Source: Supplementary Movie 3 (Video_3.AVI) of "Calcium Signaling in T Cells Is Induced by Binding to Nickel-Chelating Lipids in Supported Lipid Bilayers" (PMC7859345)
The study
The authors add Jurkat T cells (a human T-cell line, here expressing non-signalling rat CD48) to glass-supported lipid bilayers and record intracellular calcium. They vary the amount of nickel-chelating lipid, DGS-NTA(Ni), normally used to anchor His-tagged proteins, and the presence of protein ligands or BSA blocking.

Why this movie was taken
It belongs to a series on ligand-free bilayers with different amounts of nickel lipid; this one has 10 wt% DGS-NTA(Ni), no protein ligand and no blocking. Cells are loaded with Fluo4-AM, a dye that brightens when calcium rises. Single greyscale panel, epi-fluorescence, 10x air objective. Recording was started when cells were added; 150 frames over 750 s, about 5 s apart. Scale bar 50 µm.

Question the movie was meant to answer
How does the calcium signal of individual cells behave over time on this bilayer, and does it differ from cell to cell?

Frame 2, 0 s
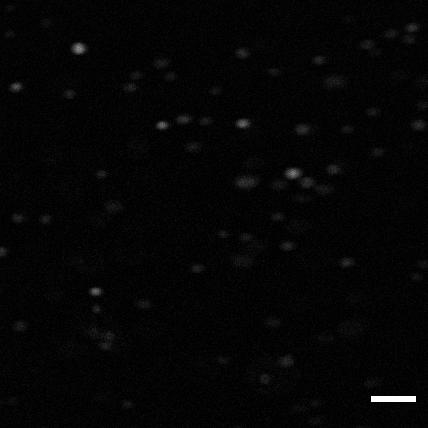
Jurkat T cells are sinking onto a lipid bilayer that offers them no protein ligand, and most still hold their cytosolic calcium low. A resting T cell keeps calcium near 100 nM by pumping it out of the cell and into the endoplasmic reticulum. Normally, T-cell receptor engagement activates the kinases Lck and ZAP-70 and then PLCγ1, which makes IP3. IP3 empties the ER store, STIM1 senses the loss, and Orai1 channels in the plasma membrane open, so calcium rises within seconds and can stay high for minutes.

Here that trigger should be missing. The rat CD48 these cells carry does not signal, and the bilayer presents only lipid, a tenth of it by weight carrying chelated nickel, with no BSA to cover it. The experiment therefore asks whether the surface itself can raise calcium, and whether each cell responds alike.

At this moment most cells show faint Fluo4, while about half a dozen scattered ones are clearly brighter. Those may have touched down first and begun to respond, but uneven dye loading or a stressed, leaky membrane would look the same in one frame. Several broad, blurred cells probably lie above the focal plane, still falling, so their dimness partly reflects defocus.

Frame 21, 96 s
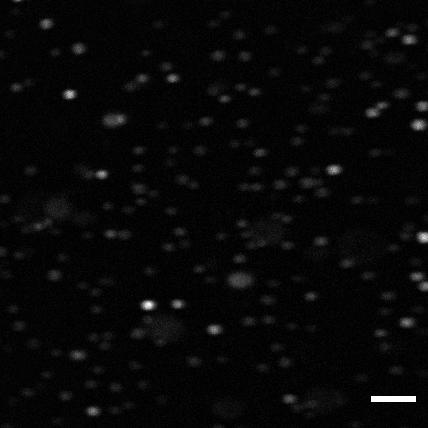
Individual T cells are raising calcium one at a time on a bilayer with no protein ligand, while most neighbours stay at rest. About two dozen have fired since the start, and cells already settled jump to bright Fluo4 at different moments, among them roughly 30, 40, 55, 85 and 96 s in. Most rise within about 15 s; the earliest of these then declines slowly but remains elevated more than a minute later. That shape suits rapid store release followed by Orai1 entry, with pumps clearing calcium, though Fluo4 cannot identify the source.

Most of the initially bright cells have faded towards the level of their neighbours, one within 15 s, so uneven dye loading now explains them poorly; they were probably already in a calcium transient.

Many more cells have landed, yet most remain dim, so arrival alone is not enough. Nickel lipid may bind surface proteins and tighten contact, perhaps excluding the phosphatase CD45 and favouring receptor phosphorylation. Without a nickel-free comparison, this movie cannot separate that from general adhesion.

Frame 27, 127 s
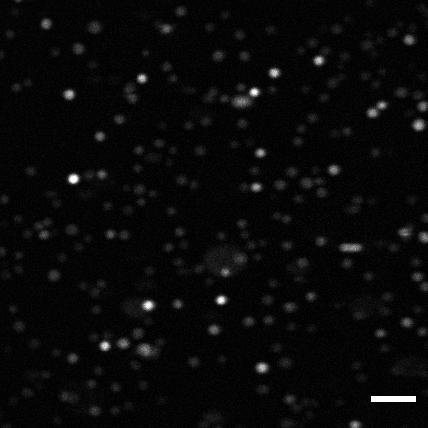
The T cells keep firing independently, and the delay between landing and calcium rise differs greatly from cell to cell. Around twenty cells brighten between 96 and 127 s, scattered across the bilayer, many of which had sat dim for over a minute. Another cell first appears dim at 111 s and is bright by 117 s. Several rise within one 5-s frame, faster than the 15 s noted before, which fits regenerative IP3-driven store release once a threshold is crossed. Close neighbours mostly stay dark, arguing against a substance spreading between cells.

Decay varies too: some cells bright at 96 s are nearly at rest by 127 s, while one stays strongly lit, perhaps because Orai1 entry persists there.

One falling cell was already a bright blur at 96 s and sharpened as it settled. Its total light stays nearly constant while it sharpens, so the brightening is refocusing and its calcium was already raised before firm contact; the bilayer need not explain every bright cell.

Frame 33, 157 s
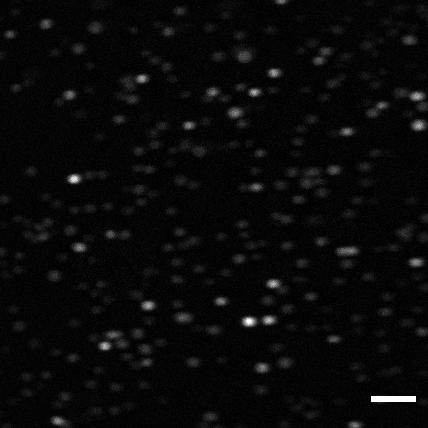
The T cells keep entering calcium transients one by one while others recover. More than ten cells newly brighten across the bilayer between 132 and 157 s, so the long, variable delay persists, and most settled cells still hold calcium low.

Two neighbours about 20 µm apart now fire close together: one jumps to bright at 142 s and the other peaks at 152 s. The second was already creeping up from about 127 s and had roughly doubled its resting signal by 142 s, so it began to rise before its neighbour jumped. A signal such as ATP relayed from the first to the second therefore explains the order poorly; a shared cue or coincidence fits better, and a nearby cell stays dim throughout. The slow creep followed by a steeper upstroke would suit calcium or IP3 building towards a release threshold.

Recovery varies as well. Several cells lit at 127 s fall substantially within 30 s, presumably as pumps outpace entry, yet one remains strongly bright. Since all face the same bilayer, differences within the cells, perhaps in receptor number, store content or contact quality, probably set delay and duration.

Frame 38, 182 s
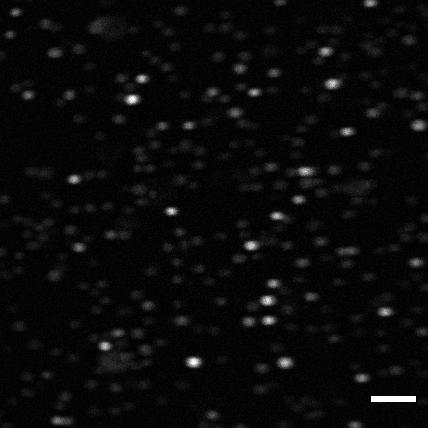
The T cells still start calcium transients independently, and the rise itself now shows two tempos. More than a dozen dim, settled cells brighten across the bilayer between 157 and 182 s. Most jump within 5 to 10 s, as expected of IP3-driven release past a threshold. One instead climbs over about 15 s, from 167 to 182 s, perhaps because its IP3 builds slowly or Orai1 entry contributes more.

That slow cell lies about 20 µm from the pair that fired close together, so some local influence remains possible. However, another cell beside them stays dim, while cells 100 µm or more apart light up together by 162 s, so coincidence remains sufficient.

Recovery also stays individual: the pair's first cell dips by 167 s, then rises again and holds high calcium, while its partner peaks at 152 s and falls below half that level by 182 s. Cells on one uniform lipid surface thus differ in timing, rise and duration. Broad faint patches are probably bright cells or clumps still sinking, and cannot be scored yet.

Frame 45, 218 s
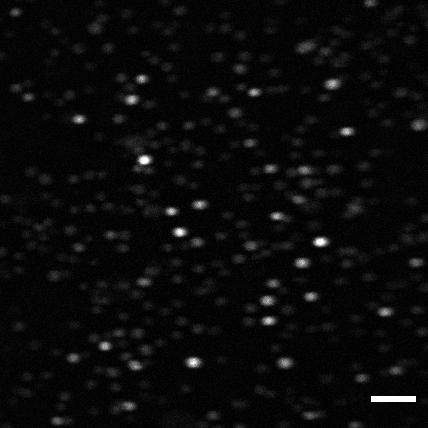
The T cells keep starting calcium transients one by one, and two of the new ones show a small foot before the jump. About twenty cells brighten between 182 and 218 s. In the two with a foot, Fluo4 lifts slightly in one frame and the cell is bright at the next observation. That would fit small local IP3-receptor releases building to a threshold, though a frame catching the upstroke midway would look the same. Another cell jumps by 213 s, while a fourth climbs over about 15 s, so the slow rise seen earlier was not unique.

Recovery stays individual. Several cells lit at 182 s are nearly at rest by 218 s, while others barely fall, probably because Orai1 entry still balances the pumps.

One of the broad patches tightened into a bright cell by about 190 s and then faded as it settled, supporting the sinking-clump reading. Another cell comes into focus already bright by 213 to 218 s, so firm, prolonged contact may not precede every rise.

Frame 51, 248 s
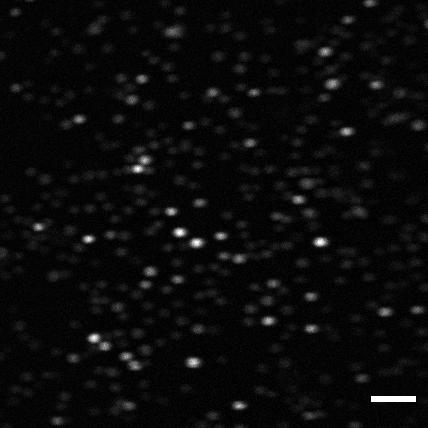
The T cells keep entering calcium transients at unrelated times, but several new ones now arise beside cells that are already lit. More than twenty cells brighten. One jumps by 223 s about 20 µm from a bright neighbour, and a third, about 30 µm further along, follows by 228 s. Three others fire within roughly 10 to 15 µm of lit cells. This is the pattern expected of contact or a released signal such as ATP, but other nearby cells stay dim and isolated cells also fire, so crowding could produce these clusters by chance.

Some cells now fire for a second time. One that peaked near 165 s and had fallen almost to rest climbs again over about 15 s to a second peak at 238 s, and two others lit earlier relight by 228 and 248 s. Refilling of the store between releases would allow this.

Transient shape still varies. The third cell of the row loses much of its peak within 10 s, while the second stays bright, probably through sustained Orai1 entry, and an isolated cell jumps within one frame.

The broad patch near one bright pair tightened into a lit cell by 223 s and had largely faded by 238 s, so its transient probably began before firm contact.

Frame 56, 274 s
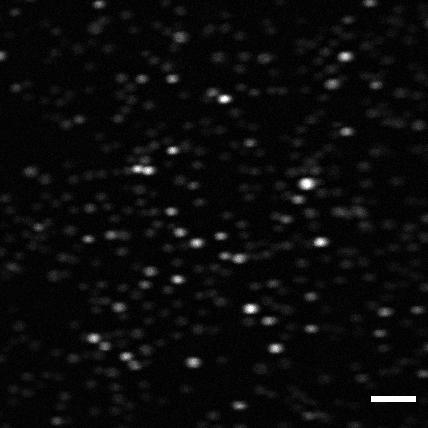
The T cells go on starting calcium transients individually, and several are caught part-way up before peaking. About fifteen cells brighten across the bilayer, two of them for a second time after returning to rest. One is dim at 258 s, partly raised at 264 s and bright by 269 s, and two already half-raised at 248 s peak by 253 s. Most strong rises so far pass through at least one such intermediate frame, which an upstroke lasting 5 to 10 s would give at this frame rate. A partly raised frame therefore shows how long the upstroke takes, and is not by itself evidence of slow build-up to an IP3-receptor threshold.

After peaking, these two diverge: one loses much of its signal by 274 s while the other stays high, probably through sustained Orai1 entry.

Another cell fires by 258 s about 20 µm from one that has just faded, and one by 274 s about 15 µm from a lit neighbour. Isolated cells also fire, so local signalling remains unproven.

A blurred, settling cell sharpens and becomes far brighter by 264 s, probably a real calcium rise beyond refocusing. By contrast, one broad patch resolves into a row of dim cells by 274 s, so such patches can also be clumps of resting cells.

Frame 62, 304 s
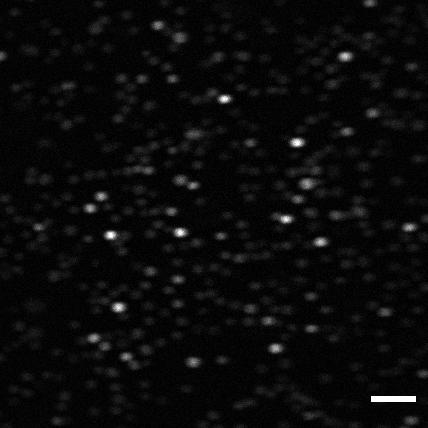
The T cells keep starting calcium transients separately while other responders recover, so the lit set turns over only partly in 30 s: about three quarters of the cells clearly lit at 304 s were already lit at 274 s. More than ten cells brighten. One is strongly lit by 279 s and stays so. Another, still partly raised at 274 s from a transient that began near 200 s, rises again to a second peak by about 284 s, then slowly declines. A third climbs over about 10 s and holds a plateau to 304 s, probably through Orai1 entry.

Two cells about 18 µm apart rise almost together, both partly raised at 279 s and brighter by 284 s, and another about 35 µm away fires in the same interval. A shared local signal is possible, but isolated cells also fire by 294 and 304 s, and many neighbours stay dim.

One very bright cell falls sharply by 279 s and is near rest by 304 s, and a touching lit pair fades in parallel. Two others remain strongly lit throughout, so calcium clearance differs between cells as much as onset.

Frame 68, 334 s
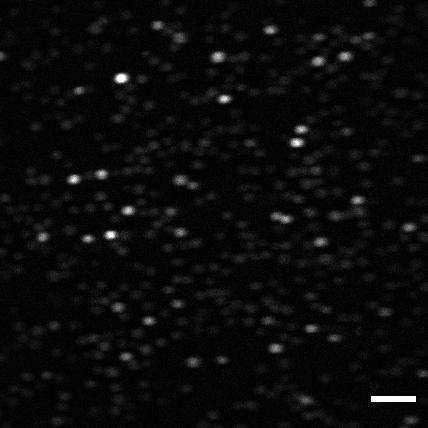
The T cells keep firing individually, but starts bunch at the end of this interval: about seven cells light up together by 334 s, four of them within roughly 75 µm of one another. One of the seven jumps from dim to the brightest in the field within a frame, while another, half-raised at 329 s, peaks at 334 s. Two sit at one end of a row of cells, about 30 µm apart, yet the rest of the row stays dim. A signal spreading outward should have recruited those neighbours, so chance bunching remains the simpler reading. At least four of the seven had already fired and recovered earlier in the movie, so some cells here are firing repeatedly, about 90 to 250 s apart, while many beside them have stayed dim.

Earlier, a dim cell about 15 µm from a persistently lit one fires by 314 s and stays high, probably through Orai1 entry. A cell caught part-way up at 304 s peaks at 309 s and falls to less than half by 334 s, a single brief transient.

One lit, blurred cell sharpens as it settles and is nearly at rest by 334 s, again suggesting its transient began before firm contact.

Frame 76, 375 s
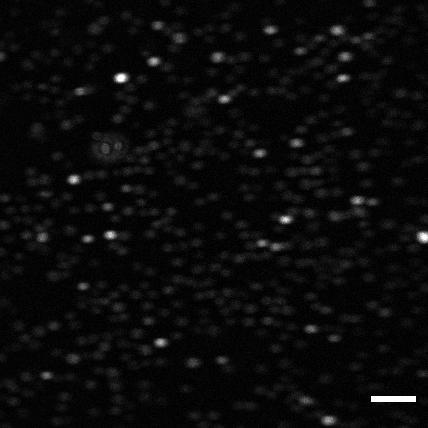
The T cells return to scattered, individual calcium starts, so the bunching at 334 s did not grow into a wave. Nearly twenty cells brighten. Three far apart are lit by 350 s, and another becomes the brightest in the field between 370 and 375 s.

One cell rises again before it has fully recovered. It fades until about 360 s, then recovers strongly by 370 s as a resting neighbour about 17 µm away lights up. Repeated IP3-receptor release from a partly refilled store would explain the second rise. The neighbour's timing hints at local signalling, but other cells touching the lit one stay dim.

Duration still varies. One cell peaks at 355 s and has lost over half its signal by 370 s, whereas the brightest cell at 334 s is still strongly lit 40 s later, probably through Orai1 entry. Two side-by-side lit pairs split: one member falls towards rest while the other holds more calcium, so clearance is set within each cell.

A broad ringed patch drifting in by 370 s is probably an out-of-focus clump and cannot be scored.

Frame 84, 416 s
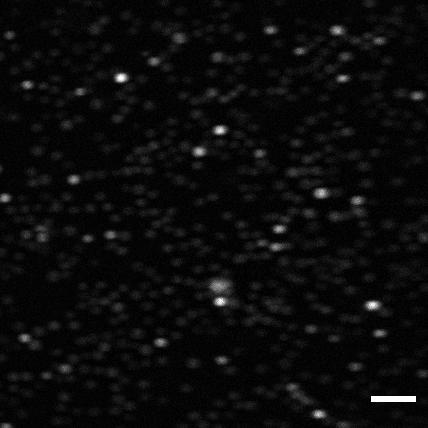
The T cells keep starting calcium transients at unrelated times, more than a dozen across the bilayer. One jumps by 385 s and is still strongly lit at 416 s, probably through Orai1 entry, while another climbs from 395 to 410 s and then largely holds. The brightest cell at 375 s falls to near rest, so even large transients can end within about 45 s.

The ringed patch is a clump of several cells, drifting nearly 200 µm while slowing and tightening, as expected of cells sinking towards the bilayer. By 416 s it is a bright, still blurred mass, so some members probably hold raised calcium before firm contact. A settled cell about 18 µm away is partly raised at 410 s and bright at 416 s. A signal from the clump could explain that, yet cells along its path stayed dim, though it was then higher.

Elsewhere, one cell lights by 410 s as its neighbour about 13 µm away fades; coincidence still suffices.

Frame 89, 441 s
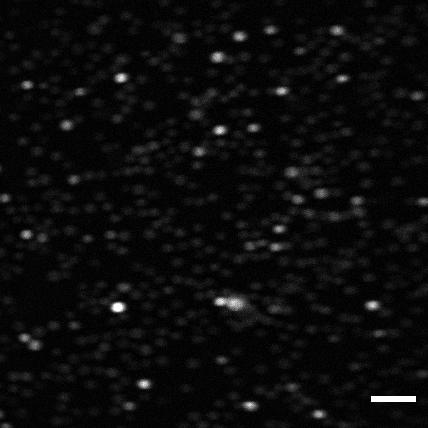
The clump now goes through a calcium transient of its own as it comes to lie against the lit cell beside it. Fluo4 climbs to a peak at 421 to 431 s, then falls clearly by 436 s while the mass swings partway around that neighbour, which stays lit. The clump's total light rises by more than half, which refocusing alone would not give, so probably several members raised calcium together; some of the fading may be defocus. Dim cells around it stay at rest even at the peak, weakening the idea that it releases a far-acting signal; a contact effect on the touching cell remains possible.

Elsewhere the T cells keep firing separately, more than ten in all. The brightest isolated cell at 436 s had already fired near 280 s and returned to rest, so this is its second full transient. Another, about 90 µm away, jumps from rest by 436 s. Several cells lit at 416 s return nearly to rest, while others barely decline, so recovery remains individual.

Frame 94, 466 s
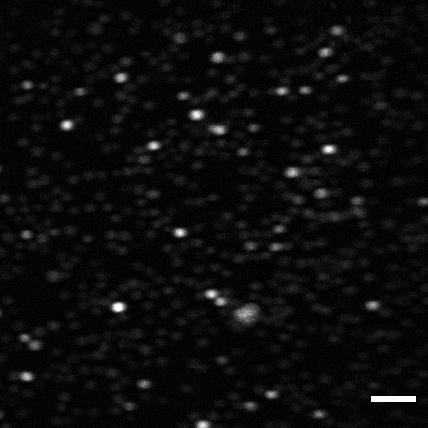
The T cells keep starting calcium transients individually, about a dozen in all, and five light up together by 456 s. These lie up to nearly 500 µm apart, too far for a released signal to diffuse in seconds, so coincident starts need no communication. One of them has fired twice before, near 165 and 238 s.

Beside the clump, a dim cell jumps by 451 s about 13 µm from the lit cell the clump had touched, on the opposite side. A contact relay could explain this, but other close neighbours stay dim.

The clump drifts about 18 µm away, dimming and spreading, so it was never anchored to the bilayer, and defocus may account for much of its fading. The lit cell stays raised without it.

Two half-raised cells peak by 446 s, then one loses most of its signal within 15 s while the other stays bright, probably through sustained Orai1 entry. Another, lit near 200 and 284 s and since recovered, lifts slightly at 461 s and is bright again at 466 s, so one cell can run through several transients minutes apart.

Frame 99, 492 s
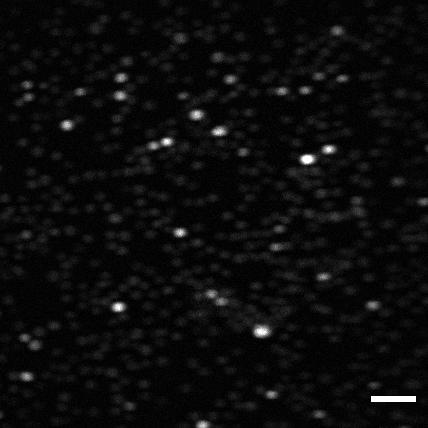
The T cells keep entering calcium transients individually, with about eight new starts, and the drifting clump brightens twice. Fluo4 jumps in a compact spot within the clump by 471 s, fades by 481 s, then strengthens again by 492 s. One member could be firing repeatedly or two in turn, but the clump has moved about 25 µm further and tightened, so tumbling and refocusing could produce part of this.

The touching lit pair it left behind declines slowly together, with no abrupt loss, so their calcium does not depend on the clump staying close.

Among settled cells, one jumps from rest by 476 s. Two others are partly raised at 486 s and bright by 492 s, one becoming among the brightest in the field, an upstroke of about 5 to 10 s. Another peaks at 471 s and is nearly at rest by 492 s, whereas several hold high calcium throughout, probably through continued Orai1 entry.

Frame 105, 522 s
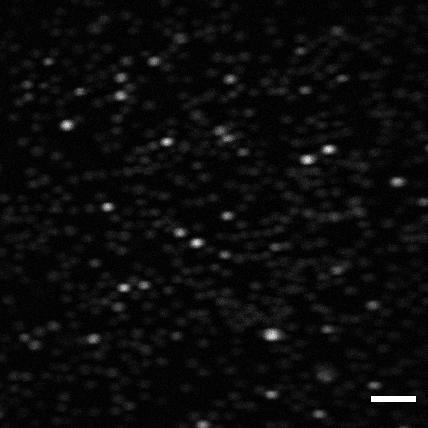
The T cells keep starting calcium transients individually, a dozen or more this time, and one trio tests local spread. Beside a long-lit cell, the neighbour about 22 µm away is only partly raised at 502 s and peaks after 512 s, whereas a cell some 34 µm further out is already bright by 502 s. A signal spreading from the lit cell should have reached the nearer one first, so independent firing fits better. All three had fired before, between about 200 and 253 s, and then the nearer one preceded the outer one; the order has now reversed, which again argues against a fixed relay. Another pair 22 µm apart does light in succession, by 507 and 517 s; the second jumps from rest in one frame.

Recovery remains individual: a strongly lit cell close to that pair declines over 30 s to near rest, while others hold high calcium, probably through Orai1 entry. The touching pair the clump left behind also returns nearly to rest.

The clump slows, dims around 507 s and partly regains its signal, through calcium or refocusing. A blurred, ringed body drifting in nearby from 507 s is probably still sinking.

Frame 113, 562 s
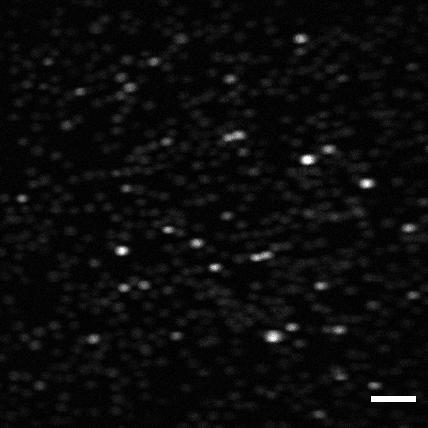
The T cells keep starting calcium transients individually, more than fifteen this time, but several new starts touch a lit or fading cell. In one row, a cell lights by 547 s and its touching neighbour by 552 s, while the rest of the row stays dim. Elsewhere, a cell beside a persistently raised one brightens by 557 s, and three others fire about 13 µm from cells already fading. A contact-linked signal could do this, though in so crowded a layer chance could still pair them, and isolated cells also light by 557 s.

Duration still varies. One cell jumps by 527 s and fades steadily; another peaks at 542 s and falls by 557 s. A cell already lit at 522 s instead strengthens by 537 s and stays very bright, probably through renewed store release or greater Orai1 entry.

The blurred body shrinks into a small, mostly dim cluster, supporting the sinking-clump reading and suggesting that most members are near rest.

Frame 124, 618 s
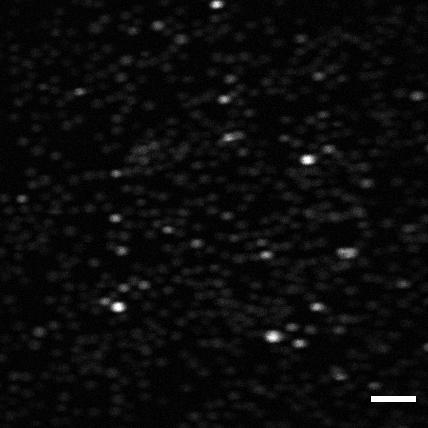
The T cells keep starting calcium transients individually, more than a dozen across the bilayer, and repeat firing is now plain. At least three cells that had fired and returned to rest minutes earlier light up again by about 600 s, one of them for the third time. Another cell, strongly lit at 562 s, fades to about two thirds by 583 s, recovers by 593 to 598 s, then falls close to rest by 618 s. Renewed release from a refilling store would explain both patterns; in receptor-stimulated Jurkat cells, store release and Orai1-type entry both oscillate (PMC10641176), and Fluo4 cannot tell them apart.

Two neighbours about 16 µm apart fire in sequence: the first peaks at 598 s, and as it fades the second is partly raised at 608 s and among the brightest in the field by 613 s. A local signal could link them, but the second had already fired near 280 and 435 s without that neighbour lit, so coincidence remains sufficient.

Duration still varies. One cell, lit by 573 s, is nearly at rest by 608 s, while two very bright cells barely decline over the whole interval, probably through sustained Orai1 entry. A blurred body, lit by 608 s where no bright cell sat before, may have arrived with calcium already raised.

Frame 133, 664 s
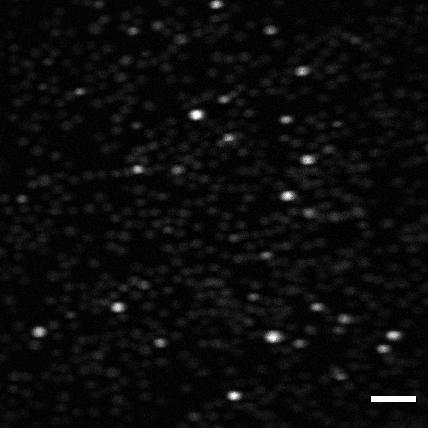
The T cells keep starting calcium transients individually, more than a dozen across the bilayer, and five or more are newly lit by 658 to 664 s, some up to 400 µm apart, again without any need for communication. Two of these had fired before, near 456 and 335 s, and recovered fully in between. Another lifts only faintly until 654 s and is among the brightest by 664 s. A further cell goes from rest to strongly lit between 633 and 644 s and holds, probably through Orai1 entry.

A drifting clump tightens into a compact lit body by 633 s. It stays sharp but falls towards rest between 654 and 664 s, so loss of calcium explains the fading better than defocus, and its transient probably began before firm contact. A cell near the clump's earlier path lights by 644 s, but it had also fired near 225 s, long before the clump came, and others along that path stay dim.

Two neighbours about 19 µm apart fire in sequence, by 649 and 664 s; coincidence remains sufficient. A touching lit pair fades nearly to rest by 649 s, while several long-lit cells persist.

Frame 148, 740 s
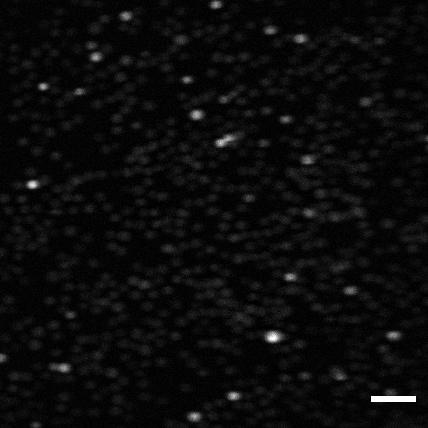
The T cells are still starting calcium transients individually as the recording nears its end, nearly thirty across the bilayer in 75 s, and repeat firing continues. One cell, bright at 664 s, fades to under half until about 710 s, then rises again by 725 s and stays lit, fitting another release from a partly refilled store.

Another cell lifts faintly at 674 s, is bright by 689 s and sinks towards rest over the next 50 s; its climb spans several frames, so a slow build-up to a release threshold is plausible here. Meanwhile a strongly lit cell about 40 µm away falls to near rest by 704 s, whereas one very bright cell persists throughout, probably through Orai1 entry. A cell touching a lit one fires by 674 s and both stay raised; contact signalling remains possible, but isolated cells also light by 704 and 740 s.

At 740 s only some two dozen of about 650 cells are clearly lit, fewer than the 40 or so lit near 220 to 280 s among about half as many cells, so the lit fraction has fallen. Across the movie, single cells differ in delay, rise, duration and repetition on this ligand-free bilayer, but attributing the firing to nickel lipid still needs nickel-free and BSA-blocked controls.

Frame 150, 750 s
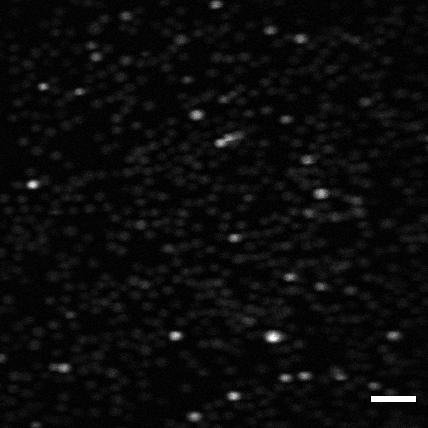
The T cells are still entering calcium transients individually as the recording ends, without ever becoming synchronised, but firing has slowed. New starts have fallen from about 33 per 50 s between 150 and 250 s to about 20 per 50 s at the end, although roughly twice as many cells are now on the bilayer. About seven cells brighten within the last 10 s, a small bunch that chance could produce. Two about 200 µm apart jump between 740 and 745 s and hold; one of them had fired before, near 400 s. A third is barely raised at 745 s and among the brightest at 750 s, and it too had fired and recovered, near 527 s.

Two neighbours about 21 µm apart also brighten by 745 s: one was already partly raised, the other starts from rest. Local signalling could link them, but the distant starts do not need it.

Recovery remains unequal: one lit cell falls close to rest within 10 s, several decline partway, and the brightest barely changes, probably through continued Orai1 entry.

The movie thus shows asynchronous, variable and often repeated transients without added ligand, while most cells are dim at any moment. It cannot show by itself whether nickel lipid, adhesion or spontaneous activity starts them.

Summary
The Jurkat cells raise cytosolic calcium one at a time on a bilayer with no protein ligand. In T cells generally, IP3 empties the ER store, STIM1 senses the loss and Orai1 channels admit calcium until pumps restore rest. The transients here suit that sequence, but Fluo4 reports only the calcium rise, not its source.

At 0 s about half a dozen of some 75 visible cells are lit, and most of these fade by 96 s. Settled, dim cells then start firing at scattered times, and the lit number peaks at about 40 between 220 and 280 s. New starts continue to 750 s but slow, from about 33 to 20 per 50 s, while the cells on the bilayer roughly double to about 650. Local bunches, as at 334 s, never grow into a wave.

Most strong rises take 5 to 10 s; a few climb over 15 s or more. The typical transient stays above half its peak for about 35 s, but some last minutes. Repeat firing is common: at least 30 stationary cells fire strongly, return to rest and fire again, typically about three minutes later (for example near 280, 435 and 613 s in one cell).

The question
The movie answers it clearly in descriptive terms. Single cells produce asynchronous transients that differ in delay, rise, duration and repetition. The lit set is almost wholly different between 218, 375, 522 and 750 s. Of stationary cells followed for at least five minutes, about four in ten fire strongly at least once and the rest stay dim. Slow and abrupt rises appear together at 167 to 182 s, and unequal recovery at 350 to 375 s.

The cause is not settled by this movie alone. The study's companion recordings, scored the same way, point to the exposed surface: about 40% of cells fire here, 28 to 29% with 2 or 5 wt% nickel lipid, 48% with 10 wt% plus CD2, but only 6% on a BSA-blocked 10 wt% bilayer with CD2, and about 75% on OKT3-coated glass. Spontaneous activity alone therefore explains little of it. These are single recordings with different landing times and none lacks nickel, so nickel and general adhesion are not separated. Similar ligand-free signalling by Jurkat cells carrying rat CD48 on glass coated with non-specific antibody has been attributed to local CD45 exclusion (PMC7820804). Delay from true contact is only partly measurable, since neither contact nor height is recorded.

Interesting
1. Firing fades with time. Among 124 cells present from about 100 s to near the end, some 70% fire, but their rate falls from about 0.11 per cell per minute before 450 s to below 0.04 after 525 s. Later arrivals also respond less: about 14% of cells first seen before 250 s fire within 100 s, against about 5% of those arriving after. Resting Fluo4 dims only about a sixth, too little to explain this. I am fairly sure of the trend, not its cause: adaptation, a changing surface, or cells altered by longer suspension. Adding fresh cells to a used bilayer, and waiting cells to a fresh one, would separate these.

2. Some cells arrive with calcium already raised, suggesting spontaneous or handling-induced transients. Around 96 to 127 s one bright blur sharpens with constant total light, so refocusing cannot have created its signal; a clump behaves similarly by 633 s. Confidence is moderate to good for these, lower for others. Recording suspended cells, and pairing calcium with interference-reflection imaging of contact, would test how common this is.

3. Neighbours sometimes fire in sequence (547 to 552 s, 598 to 613 s), which could suggest ATP or contact. Confidence is low: stationary, strongly firing cells within 25 µm co-fire within 15 s no more often than expected by chance, though such pairs are few. In the pair at 142 to 152 s the later cell had begun rising first, and one trio reversed its order between two rounds of firing. Denser layers imaged faster, with apyrase or P2X blockers, would test it.

